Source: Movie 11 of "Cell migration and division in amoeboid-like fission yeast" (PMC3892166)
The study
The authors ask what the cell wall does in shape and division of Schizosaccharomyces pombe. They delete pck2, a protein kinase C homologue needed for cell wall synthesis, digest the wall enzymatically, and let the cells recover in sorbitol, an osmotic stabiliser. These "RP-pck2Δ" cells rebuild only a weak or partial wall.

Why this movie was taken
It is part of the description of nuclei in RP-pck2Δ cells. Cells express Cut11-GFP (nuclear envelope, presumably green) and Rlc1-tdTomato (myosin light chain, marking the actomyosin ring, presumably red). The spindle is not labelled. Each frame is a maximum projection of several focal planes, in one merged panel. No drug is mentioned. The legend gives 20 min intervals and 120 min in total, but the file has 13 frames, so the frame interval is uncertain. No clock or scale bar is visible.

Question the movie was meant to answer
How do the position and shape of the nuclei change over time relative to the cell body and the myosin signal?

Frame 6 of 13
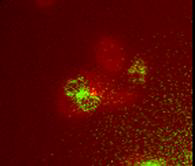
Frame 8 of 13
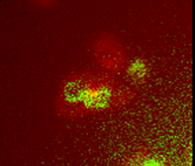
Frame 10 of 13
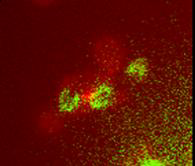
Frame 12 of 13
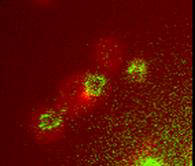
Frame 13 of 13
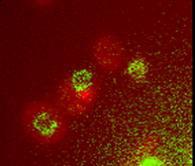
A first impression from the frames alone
The nucleus becomes an hourglass in the neck, then rounds up with a short-lived tail. Frames: a compact outline in frame 10 becomes a small lobe in the body plus another in the bulge in frame 11, a single oval with a short tail toward the neck in frame 12, and a round outline in frame 13. Inference: one nucleus passes through a constriction much narrower than itself and recovers within one or two intervals. Known: yeast nuclei lack a lamin network, which fits high deformability. A brief break into two nuclear bodies that rejoin is less likely but not excluded. The tail could be stretched envelope or a fragment left in the neck.

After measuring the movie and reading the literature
A nucleus squeezes through a neck, then rounds
In 1 of 1 fission yeast cell filmed here, one of two nuclei appears as two lobes at the neck of a growing bulge and is a single round nucleus inside the bulge two frames later, which the source paper already shows in a figure and describes.

The main limit comes first. Whether the two lobes of the nucleus stay joined in the neck cannot be decided from this film. The gap between them in frame 11 reads 26-35, above the gap to a clearly separate nucleus in that frame (5) but below the gap between two close separate nuclei in frames 9 and 10 (47-99). A uniformly labelled tube should be bright in a simulation. Low pore density, blur or a brief break would all look like this.

What is seen, in 1 of 1 cell, is clear. Of two nuclei, the one nearer the bulge is a single outline in frame 10, two hollow lobes in frame 11, an oval with a spot pointing to the neck in frame 12, and round inside the bulge in frame 13. The waist lies at the mouth of the bulge, while the myosin spot sits away from it in the cell body. The waist is 4-5 pixels against 24 for the nucleus, near the resolution limit. The tail is real: none of 3050 nearby positions is as bright, and it is gone in frame 13, though brighter noise exists far from the cell.

Passage of one deformable nucleus is the simplest account, about 75%. About half of its signal was on the body side in frame 11 and only about 6% was near the neck one frame later. Against it, conservation of the signal is weak evidence: the ratio to a neighbour ranges from 0.84 to 1.21 with the method, dips in frame 12, and the other nucleus, which crosses nothing, drifts from 1.53 to 1.07. Complete pinching with rejoining gets about 15%. An apparent fall in volume is no larger than the scatter of untouched nuclei. The driving force and the role of missing lamins are untested.

None of four other movies opened repeats the event; Movie 10 has a nucleus entering a bulge with a spindle. One other cell, in Fig. 3B, shows a stretched nucleus in a neck that is later round.

The source paper reports it. Fig. 6 prints these frames at 60-120 min with arrowheads on the lobed and the tailed nucleus, its legend says the nucleus deforms as it passes through the neck, and the text mentions partial or total nuclear pinching there. Fig. S4, with the same markers, shows only ring behaviour. Similar squeezing and rounding is known in the rice blast fungus during mitosis. Only rough numbers from one event are added here.

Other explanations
1) Complete pinching into two nuclear bodies that rejoin or fuse, about 0.15. For: dim gap between the lobes; the authors write of occasional partial or total pinching, citing Fig. 6 at 80 min. Against: a body with about half of the signal would have to cross and fuse within one interval. A neck poor in nuclear pores, or blur, would also look dim. Untested.
2) Permanent loss of a small envelope fragment (the tail), about 0.06. For: the tail is real in frame 12, 1 of 1. Against: nothing remains at that site in frame 13. A 6% loss is below the error of the signal test, so retraction and loss are not told apart.
3) Spindle elongation, about 0.03. Against: no bar between the lobes and the lobes end as one nucleus, not two. The profile does see the tubulin bar in Movie 10 frame 6 (153-159), but tubulin is labelled there and is said not to be here, so absence of a bar is weak.
4) Noise, focus or splicing, about 0.01. Against: the same shapes are in the separate grey channel of Fig. 6.

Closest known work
Nearest: PMC3892166 (source, opened): same cell, same frames, same reading; nothing is left as new except rough numbers. PMC6115875 (opened at passages): Magnaporthe oryzae nuclei of about 2 um squeeze through pegs of 0.5-0.7 um and become spherical again; same shape change, but in mitosis and in another fungus. PMC7814194 (opened at passages): fission yeast nuclei displaced by actin cables and the ring; no protrusion neck. PMC6829894 (opened at passages): review of fission yeast nuclear mechanics; no neck passage in the passages read. Abstract only: PMC1993828 (vesicle-like nuclear mechanics), PMC13556228 (Podospora nuclei deformed by microtubules), PMC9410708 (osmotic control of nuclear size).

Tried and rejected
Continuity from neck brightness: not shown. Continuity from conserved signal: weak, since the ratio depends on the method (0.84-1.21) and N1 drifts from 1.53 to 1.07. Volume loss: within the scatter of untouched nuclei. Tail as noise: rejected near the cell, 0 of 3050 positions. Width of the neck from red: the glow swamps it, only contours are usable. Spindle test against Movie 10: weak, tubulin not said to be labelled here. Rear lobe fitted 1.9 times brighter than the front: not interpreted, focus and projection could cause it.

